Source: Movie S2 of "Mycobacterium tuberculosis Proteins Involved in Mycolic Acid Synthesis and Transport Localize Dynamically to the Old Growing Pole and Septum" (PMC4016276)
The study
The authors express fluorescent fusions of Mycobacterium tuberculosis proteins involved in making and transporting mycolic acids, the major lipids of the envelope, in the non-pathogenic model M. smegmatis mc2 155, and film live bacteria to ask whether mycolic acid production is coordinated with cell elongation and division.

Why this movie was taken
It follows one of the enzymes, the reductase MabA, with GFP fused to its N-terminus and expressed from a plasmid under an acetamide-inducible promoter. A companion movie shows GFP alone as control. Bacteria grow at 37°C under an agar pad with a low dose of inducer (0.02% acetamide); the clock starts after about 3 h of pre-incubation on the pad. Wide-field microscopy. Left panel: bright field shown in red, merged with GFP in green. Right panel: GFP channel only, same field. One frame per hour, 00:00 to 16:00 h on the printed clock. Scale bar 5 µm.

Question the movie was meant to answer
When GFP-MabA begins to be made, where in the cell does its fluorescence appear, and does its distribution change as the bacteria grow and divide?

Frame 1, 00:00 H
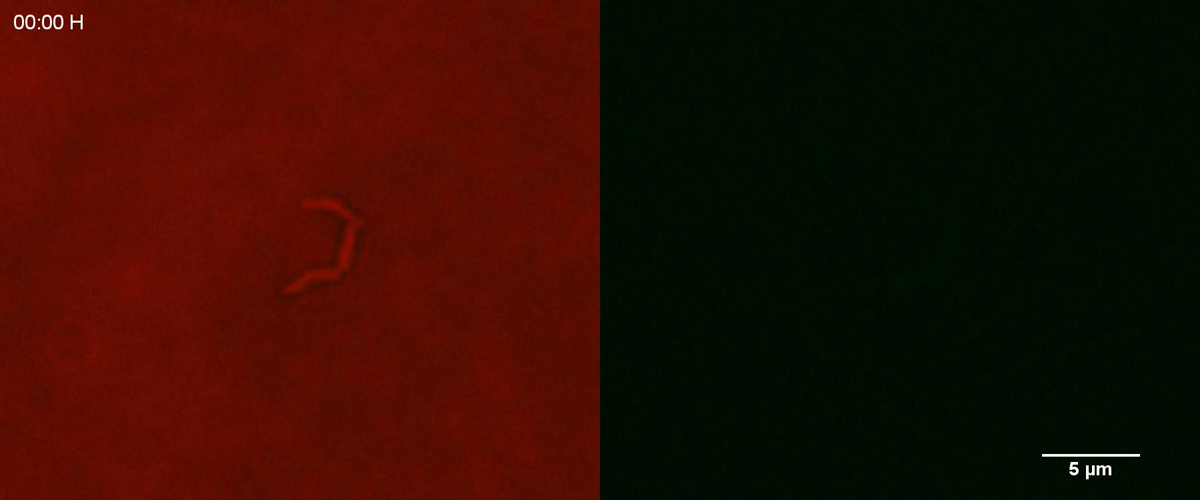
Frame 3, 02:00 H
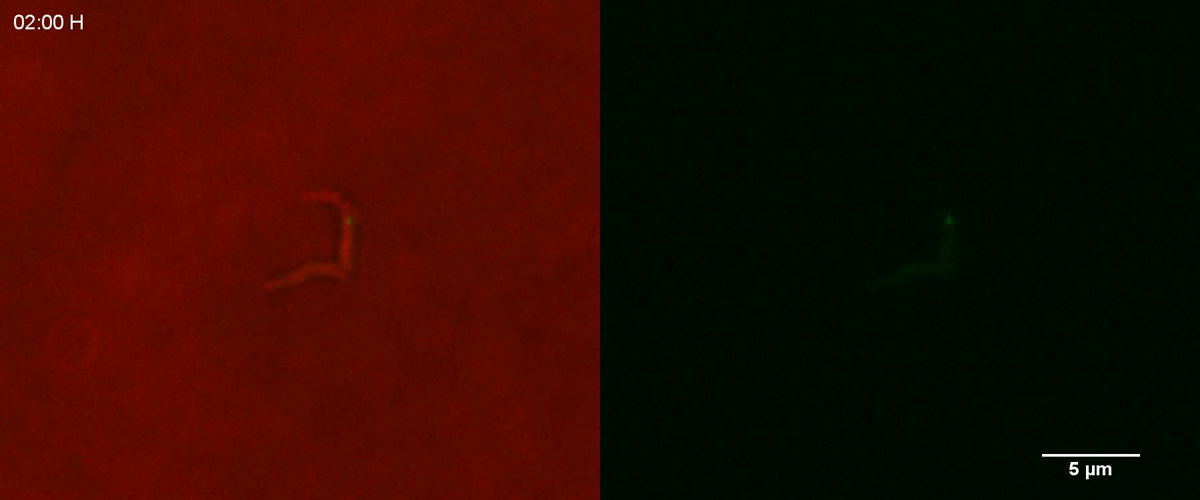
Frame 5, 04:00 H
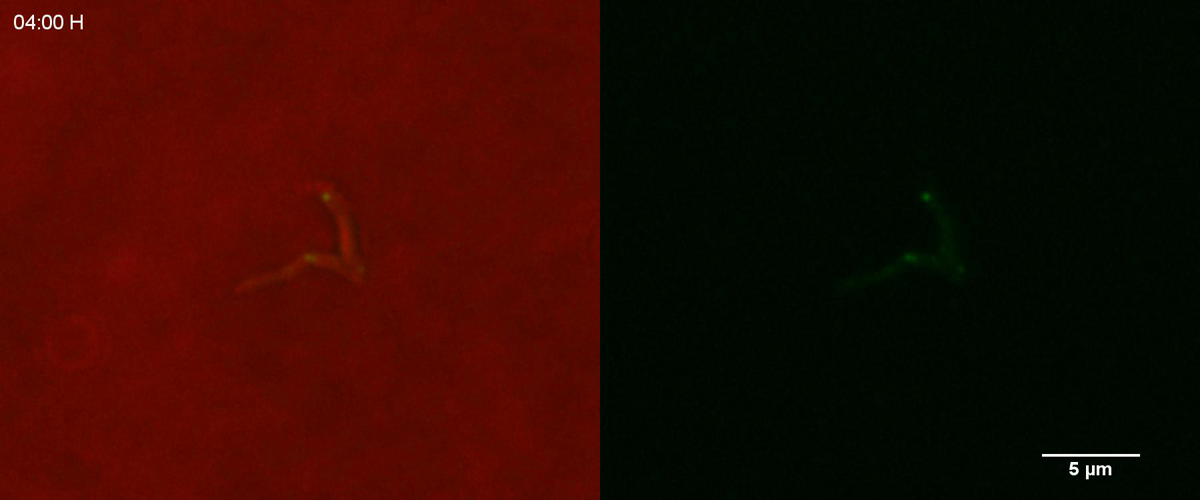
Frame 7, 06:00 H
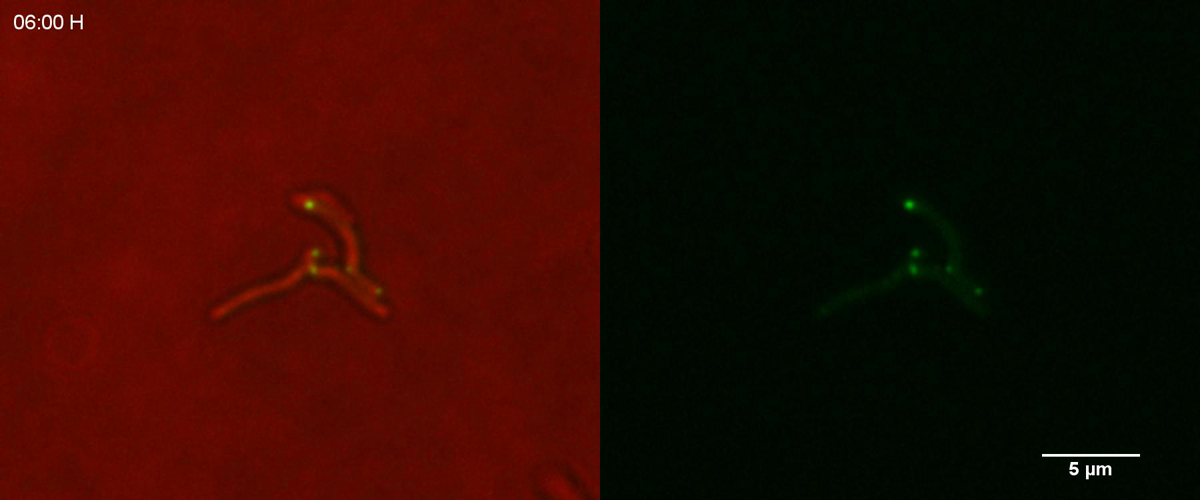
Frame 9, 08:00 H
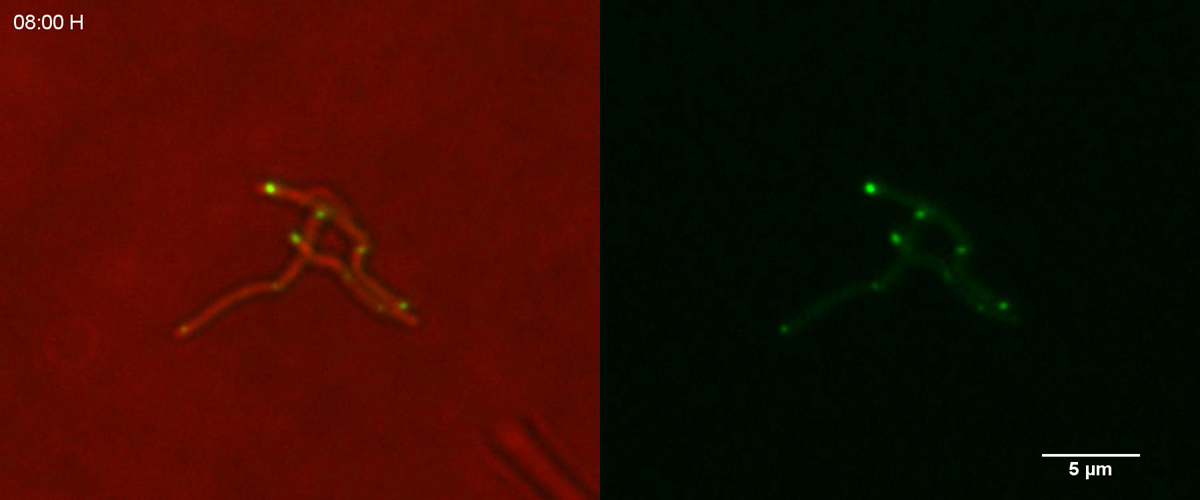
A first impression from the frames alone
Foci appear first at a junction pole and a future division site, while a free pole that is extending stays unmarked for hours. Seen: the first focus forms at the middle cell's pole beside the dark sister (01:00-02:00) and the next inside the lower cell (03:00). The lower cell's free end moves outward throughout, but a discrete focus is clear there only at 08:00. Established knowledge: the old pole usually grows faster in mycobacteria, so an enzyme that simply follows growth rate should mark it early. Inference: the free end is probably older than the junction poles, so early recruitment may follow division or newly made poles, with old poles filling later. Weak signal at low expression or defocus of this end could also explain the delay.

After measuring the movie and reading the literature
Enzyme spots appear at division sites first
In the few mycobacterial cells filmed as they begin making a fluorescent lipid-synthesis enzyme, the first strong spot forms at the division site or a pole touching a sister cell, and the free growing end brightens later, as the authors themselves describe.

What was not tested comes first: no founder's birth was filmed, so pole age is inferred, and no DNA stain, z-stack or native-level tag is available. The long delay at the free pole holds in 2 of 4 scorable cells, and a related enzyme shows exceptions.

Mycobacteria grow from their poles, usually faster at the older one, and the source paper places mycolic acid enzymes at the old growing pole. The first reader noticed that in Movie S2 the earliest GFP-MabA spots are elsewhere. That is correct for the one chain filmed. The first spot is on the middle cell's pole touching a non-fluorescent sister (contrast 10.0 at 01:00); the second is inside the lower cell (17.7 at 03:00), where the cell later divides. The free end is 4.4-5.8 at 03:00-05:00, faintly enriched at 06:00-07:00, and clear (38.1) at 08:00. A quarter-strength copy of the internal spot would have exceeded the tip signal, and bright-field contrast matches through 06:00. Before division the free half grew about 0.78 um/h, the junction half about 0.30.

An internal or junction spot is stronger first in 4 of 4 reductase cells: one in S2, two in S7, one in S3. In S3, GFP-InhA marks a junction pole at 06:00, an internal site at 07:00 and the extending free tip at 13:00. In S7 both free poles already carry bright Wag31, yet mid-cell MabA leads. There, however, the free poles are faintly marked within about 40 minutes, so the hours-long delay does not repeat. In S4, GFP-KasA marks one internal site first but also two free tips with no earlier internal focus detected. One junction-derived tip in S2 stays dim. Pole age is therefore not a strict rule.

Mechanism is untested. Recruitment for pole building, slow capture at old poles, and self-association in DNA-free space all fit; the unsplit KasA spot favours the last.

The finding is in the source paper. It says the first foci were at septal poles, with fusions 'slightly at the old poles', and that new proteins entered 'via the pole in construction'. Figure 3 draws this same free pole unmarked at 3 and 5 h. Figures 2 and 4 show only 6 h populations.

One detail is extra: in 1 of 2 S7 cells the MabA spot precedes detectable septal Wag31 by about two hours and lies a median 0.89 um away before joining it. The other cell does not show this, and Figure 5 already draws the unpaired spot, so it is only a lead.

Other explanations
1. Self-association or inclusion body forming first in DNA-free space, then inherited (mechanism, about 40%). For: ectopic plasmid expression; growing compact foci; the KasA internal spot in S4 stays one bright spot from 00:30 to 10:00 with no clear split; one S7 focus forms 0.9 um from septal Wag31. Against: authors cite splitting, no link to expression level, activity of KasB and InhA fusions, not MabA in the passage read. Missing test: DNA stain.
2. Wag31 places the first focus (about 15%). For: in S7 cell 1 Wag31 is already at mid-cell when GFP appears there. Against: free poles have more Wag31 but less early MabA; in cell 2 GFP precedes detectable septal Wag31.
3. Defocus of the free end (about 7%). Against: matched bright-field contrast 03:00-06:00; not excluded at 07:00.
4. Weak expression hiding a tip focus (about 10%). A focus below about a quarter of the internal one could be missed.
5. Red bleed-through in S7 (affects S7 only). Pre-GFP slope 0.013, 95th percentile ratio 0.069; it would inflate pole GFP, so it cannot create the mid-cell lead.
6. Enzyme follows local growth (about 5%). Against: the faster-growing half stays unmarked in S2.
7. Saturation, splicing (under 3%).

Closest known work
PMC4016276 (source; opened): nearest known result, same finding, same conclusion, same cell. Left as new: only numbers (tip contrast, extension) and a one-cell Wag31 offset.
PMC10148836 (opened in passages): MmpL3 with Wag31 at poles, mainly old, and septum; MmpL10 at the new pole after division. Different proteins, no induction-onset order.
PMC5596344 (opened in passages): peptidoglycan labelling mainly at one pole in M. smegmatis; extra Wag31-mCherry makes the two poles more alike, a caution for S7.
PMC6787098 (opened in passages): HspX-dependent polar sorting of protein aggregates in M. smegmatis; supports the aggregate rival, other proteins.
PMC9118679 (not opened; search result only): EccA3 at the growing pole. PMC4123723 (not opened; search result only): aggregating proteins in E. coli.

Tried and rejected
Rejected: defocus for 03:00-06:00; saturation; red bleed-through as source of the S7 mid-cell lead.
Went against the reading: S7 free poles are faintly marked early (cell 1 left 10.5 at 01:40 vs mid 17.6; cell 2 free pole 7.1 at 02:30 vs internal 4.2, one noisy frame). S4: a tip of the right-hand group is marked from 01:30 (10.4) and a free upper tip from about 05:30 (7.2) without an earlier internal focus detected in those cells. S2: one dim junction-derived tip.
Not usable: tip trace at f1-f2; DoG noise in S1 was zero, so GFP alone was judged by eye; cell 1 mid-cell track frozen after f40 in a check, replaced by; automatic S3 tip positions were unstable, replaced by the bright-field plot.

